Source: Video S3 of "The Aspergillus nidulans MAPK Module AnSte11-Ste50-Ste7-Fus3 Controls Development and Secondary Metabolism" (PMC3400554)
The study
The authors examine a MAP kinase module (kinases AnSte11, AnSte7 and AnFus3, and adaptor AnSte50) in the filamentous fungus Aspergillus nidulans, using tagged proteins, deletion mutants and live imaging to ask where its members are in the cell and what the module does.

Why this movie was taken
It is one of several time-lapse movies following pairs of module proteins in living hyphae. The pair here is AnSte7 (MAP2K) and AnFus3 (MAPK), each fused to half of EYFP (bimolecular fluorescence complementation); yellow fluorescence is expected where the two come together. The caption calls this signal yellow, but it looks mostly green in the frames. Red is mRFP::Histone2A, marking nuclei. The strain appears to be an otherwise wild-type host. Single panel, single focal plane, spinning disc confocal; the hyphal tip is at upper left. One frame per minute, clock 00:00:00 to 00:17:00 (h:min:s). The printed scale bar reads 1 µm.

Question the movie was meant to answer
Where in the hypha is the AnSte7-AnFus3 signal, and does its position change over time?

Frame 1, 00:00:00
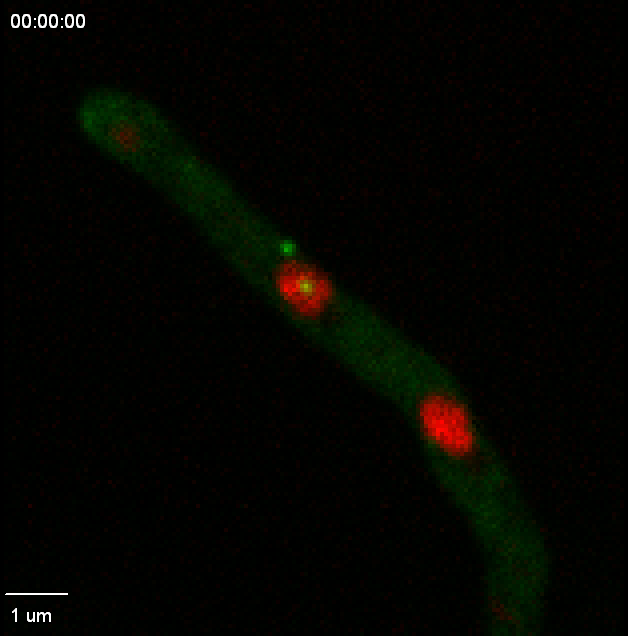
An *Aspergillus nidulans* hypha is a tube of shared cytoplasm holding many nuclei, and it extends by delivering secretory vesicles to its tip. In the related yeast pathway, Ste11 activates Ste7, Ste7 phosphorylates Fus3, and Fus3 acts partly on nuclear transcription factors, so a signal begun at the cell surface must reach the nucleus. Here AnSte7 and AnFus3 each carry half of EYFP and fluoresce only once the halves join. Because that joining is generally close to irreversible, the signal reports where pairs have formed or been carried, not whether AnFus3 is active. The movie asks whether these pairs stay put or move.

At the start, AnSte7-AnFus3 signal is spread weakly through the cytoplasm, slightly stronger at the apex, though some of this haze could be autofluorescence. Two concentrated spots stand out: one near the cortex, just tipward of the nearer well-focused nucleus, and one overlapping that nucleus. In a single plane, the second could lie inside the nucleus or on its envelope above or below. The next nucleus back has no spot. Both nuclei have compact, rounded histone signal, consistent with interphase; a fainter histone patch near the tip is probably another nucleus largely out of focus.

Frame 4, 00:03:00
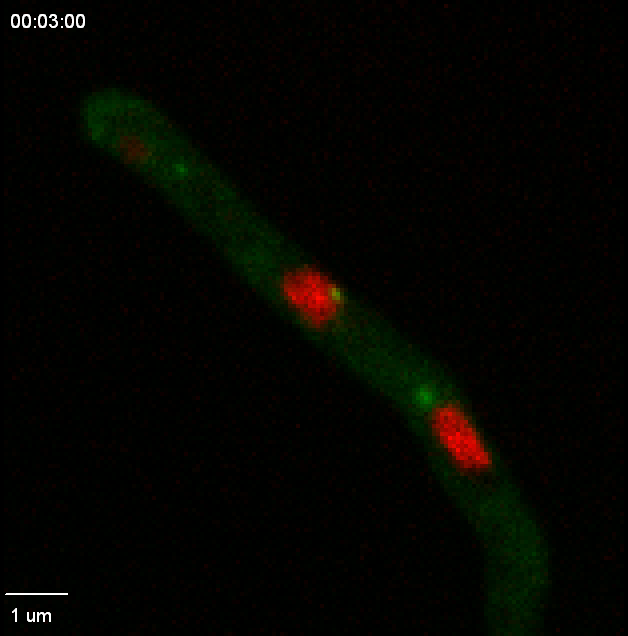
AnSte7-AnFus3 pairs are mobile and repeatedly turn up beside nuclei. The spot by the nearer nucleus appears on its cortical side at 1 min, just behind it at 2 min, and against its rear edge, partly overlapping the histone, at 3 min. The next nucleus back gains a spot on its tipward shoulder at 2 min; a dimmer one lies slightly tipward of it at 3 min. Faint spots also appear at the apex and then just behind it.

The repeated edge positions favour contact with the nuclear envelope over entry into the nucleus, making the envelope likelier for the initial overlapping spot too. Neither nucleus fills with signal, though unpaired AnFus3 could enter unseen.

The pairs probably cluster on a carrier or complex that moves along microtubules or drifts with the cytoplasm. One-minute sampling in a single plane cannot establish each spot's identity or a tip-to-nucleus route. The tip does not visibly extend, so growth cannot explain these movements.

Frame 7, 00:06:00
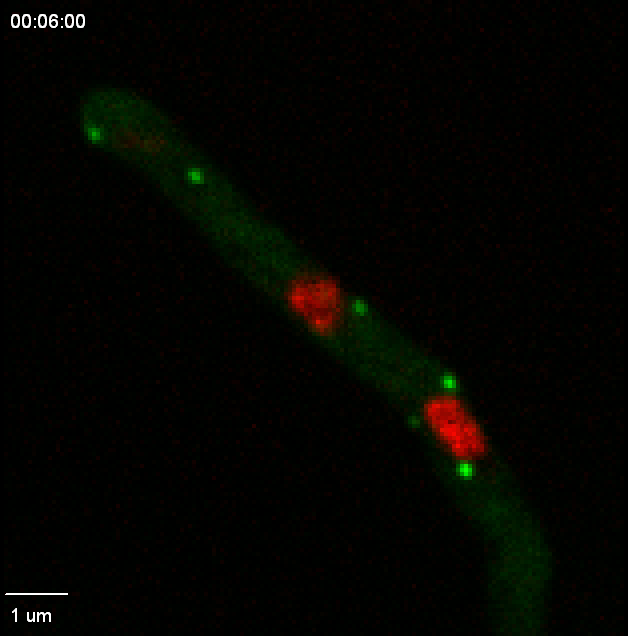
AnSte7-AnFus3 clusters now linger at particular sites as well as moving. One stays at the apical cortex from 4 min. Another brightens just behind the faint nucleus near the tip while shifting back by only about a third of a hyphal width, and a dim one holds the same spot on the lateral cortex beside the next nucleus back from 4 to 6 min. Such fixed cortical spots are probably tethered at or near the plasma membrane.

By the nearer well-focused nucleus, the rear-edge spot no longer overlaps histone at 4 min and sits farther back by 6 min, so pairs do not simply accumulate in that nucleus.

At the next nucleus back, signal overlaps the rear at 4 min and both ends at 5 min, then bright spots lie just outside the histone at both ends at 6 min. These small gaps weaken the case for steady envelope contact, although the envelope can extend beyond the chromatin. Spots at both ends might suggest spindle poles, but the histone is not mitotically condensed.

Because EYFP halves usually mature slowly, minute-scale brightening more likely reflects clustering or movement into the focal plane than new pairing. The tip still does not visibly extend.

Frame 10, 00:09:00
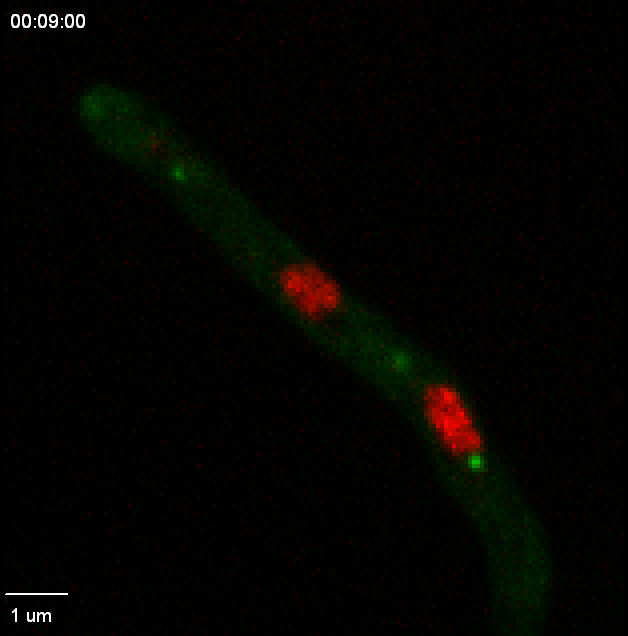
AnSte7-AnFus3 pairs keep making brief visits to one nucleus while dwelling beside another. By the nearer well-focused nucleus, signal overlaps the rear of the histone at 7 min, then no spot is visible there at 8 or 9 min. The pairs may have reached or crossed the envelope, or simply passed above or below it. No nuclear haze follows, although a small amount released inside could be too dilute to see.

At the next nucleus back, a rear spot persists throughout at a nearly constant short distance from the histone as the nucleus shifts, which fits loose attachment to the envelope. On its flank, the dim lateral-cortical spot stays fixed through 8 min while the nucleus closes on it, so a nucleus can meet a cluster that has not moved. The tipward spot dims, brightens and dims again as it moves away toward the tip, so traffic is not solely toward nuclei.

Behind the tip, a spot holds its place throughout. The lingering apical-cortical spot is gone by 8 min, when signal lies nearer the extreme tip; by 9 min the apical dome sits very slightly farther forward on that side, perhaps the start of growth. Since joined EYFP halves rarely separate, fading spots probably leave focus or disperse, with some bleaching possible, rather than unpair.

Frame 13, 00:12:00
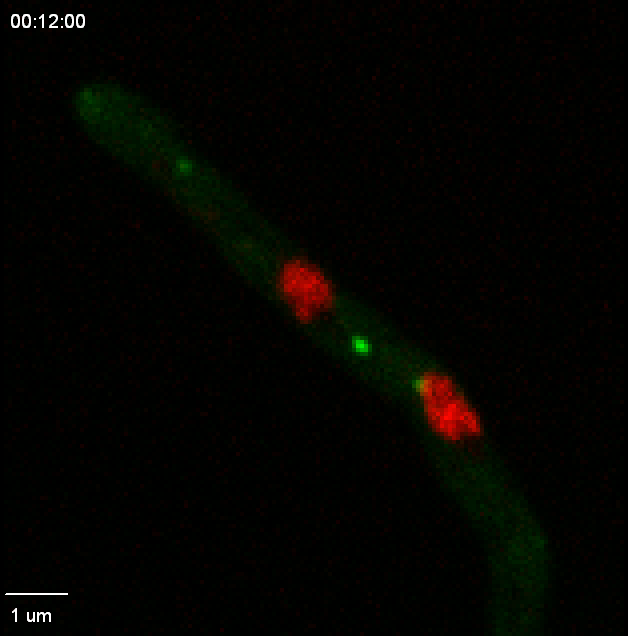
AnSte7-AnFus3 clusters appear to make short contacts with the next nucleus back and then separate from it. Its rear spot is gone at 10 min, when faint signal overlaps one flank. A bright spot lies tipward of it at 10 min and touches its tipward end at 11 min, with a dimmer spot alongside. By 12 min a bright spot sits midway between the two well-focused nuclei, while the dimmer one has barely moved and the nucleus has advanced to its edge. If the bright spots are one cluster, it came and left at nearly unchanged brightness, without emptying its signal into the nucleus, which still shows no haze.

That step, about one nuclear length in a minute, could be diffusion, drift or an interrupted motor run; microtubule-carried patches in this fungus move at micrometres per second (PMC3869923), but this sampling would miss pauses and reversals.

The tip now grows: by 12 min its dome has advanced by about a sixth of the hyphal width while the walls behind stay put, with weak signal at the leading edge. Farther back, a spot stays almost still while the faint histone signal retreats from the tip and loosens into a streak, so that spot is probably not tethered to the faint nucleus. The nearer well-focused nucleus remains without a spot.

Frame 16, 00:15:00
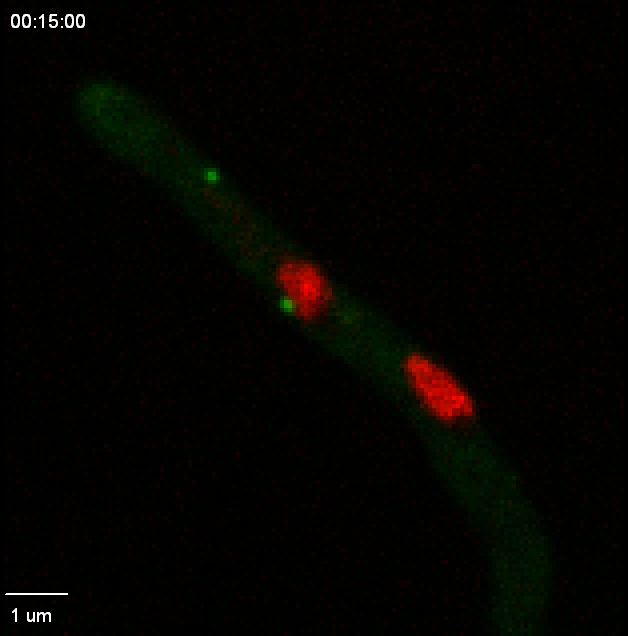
AnSte7-AnFus3 pairs return to the nearer well-focused nucleus as the next one back loses its visible spots. The cluster midway between them barely moves until 13 min, lies closer to the nearer nucleus at 14 min and abuts its cortical flank at 15 min. If this is one cluster, it left one nucleus and approached another, consistent with a carrier that pauses between runs, though drift remains possible.

Both nuclei change shape. The nearer one puts out a tapered tipward tail at 13 min, in line with the faint histone streak ahead of it, and is rounded again at 14 min. The next nucleus back lengthens by about a tenth at 13 min, with a spot on its flank, then points tipward with a spot at that end at 14 min. It has shifted tipward by 15 min, but the spot is no longer visible. Microtubule motors probably pull both. A leading point could mark a spindle pole body, though one frame cannot place pairs there. A faint spot behind this nucleus, seen at 13 and 14 min, also disappears.

Near the tip, which advances little further, the stationary spot dims, and signal reappears farther back, then at the lateral cortex. Neither nucleus gains a diffuse haze.

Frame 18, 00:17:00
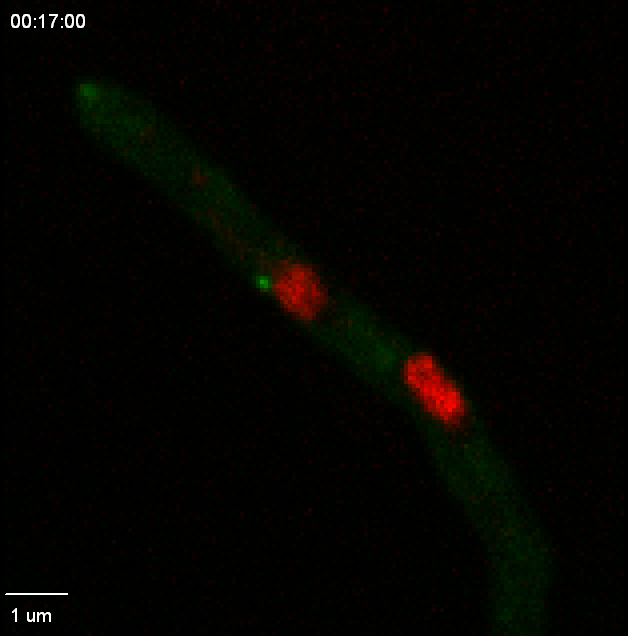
AnSte7-AnFus3 pairs stay with the nearer well-focused nucleus but change position around it. At 16 min the spot on its cortical flank overlaps the histone edge, mainly because the nucleus shifts toward a spot that hardly moves. By 17 min the spot lies just outside the tipward flank while the nucleus stays still. If this is one cluster, it could be skirting the envelope or following a microtubule past it. The edge overlap does not show entry, and no nuclear haze follows.

The next nucleus back has a blunter tipward end but keeps its advanced position, so its tipward move has paused rather than reversed. It has no sharp spot, only a weak patch ahead of it at 17 min. The lateral-cortical spot near the tip fades by 17 min, while weak signal concentrates at the extreme apex, which advances again to about a quarter of a hyphal width beyond its starting position.

Over the whole movie, pairs occupy cytoplasm, apex and nuclear margins, with repeated, changing contacts, some made when a nucleus moves onto a waiting spot. That fits carrying the module to the envelope, where AnFus3 might be released unseen, but no continuous tip-to-nucleus journey was captured.

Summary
In the related yeast pathway, Ste7 phosphorylates Fus3, which carries part of the signal to nuclear targets. Here, EYFP reports AnSte7-AnFus3 pairs that have joined, probably irreversibly, but not their activity. Pairs are spread weakly through the hyphal cytoplasm and gathered into a few clusters that alternate between moving and waiting. At 0 min, clusters lie beside and over the nearer well-focused nucleus. By 6 min, they occupy the apical cortex, the cytoplasm behind the tip, the lateral cortex and both ends of the next nucleus back. One keeps close to that nucleus's rear from 6 to 9 min; others touch its tipward side around 11-14 min. A cluster midway between the two nuclei at 12-13 min then approaches the nearer one, abuts its flank at 15 min and lies just outside its tipward flank at 17 min. Weak signal recurs at the apex, which grows slowly from about 9 min. The clusters probably pause between motor-driven moves, although drift or diffusion could also shift them. Away from spots, the interiors of both well-focused nuclei stay at about half the EYFP brightness of nearby cytoplasm throughout.

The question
The movie answers this partly. Pairs occupy the cytoplasm, the apex, sometimes the cortex, and nuclear margins, and their clusters change position from minute to minute: compare 0, 6, 9, 15 and 17 min. About 47% of spot sightings lie on a nucleus or within about a quarter of a hyphal width of its histone, a zone covering about 22% of the hypha; repeated sightings of one cluster are not independent. Contact with the nuclear envelope is well supported at 1, 11 and 15 min but not proven, since histone marks chromatin rather than envelope. The module's scaffold HamE also pairs with its MAP3K at tips, plasma membrane, septa and nuclear envelope (PMC6224500). Overlap at 0 min could lie inside, above or below the nucleus, and overlap at 16 min arose mainly because the nucleus moved. One plane per minute cannot secure spot identity, a tip-to-nucleus route or the transport mechanism. It also cannot show whether AnFus3 is released, because unpaired AnFus3 is dark.

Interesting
1. The next nucleus back slips rearward until 3 min, then advances tipward, fastest between 9 and 15 min, for a net gain of about half its length. The nearer one wobbles, puts out a brief tipward tail at 13 min and ends close to where it began. Their gap narrows, suggesting separate pulling on each. Confident in the movement, not the cause; test with tagged tubulin and dynein loss, since dynein drives nuclear migration in this fungus (PMC6065395).

2. Faint histone signal near the tip is compact until 5 min, two-lobed at 6-8 min, then retreats from 9 min and becomes a loose streak reaching toward the nearer nucleus. A tip nucleus could be stretching or migrating backward out of focus; weak autofluorescence or a tubular compartment holding mRFP is possible. Low confidence; test with z-stacks, an envelope marker and a vacuole dye.

3. The apex holds still until about 7 min, then advances by about a quarter of the hyphal width by 17 min, while the walls farther back stay put. Growth is slow: roughly 0.3 µm by the printed bar, against about 1 µm per minute usual for this species (PMC5880334). The bar may understate size, because nuclei measure about 3 µm in Video S4, two to three times longer than here. Weak apical pairs sit on the advancing side and might follow the growth machinery. Confident in the advance, low confidence in the link; test with a wall dye, a Spitzenkörper marker and longer imaging.

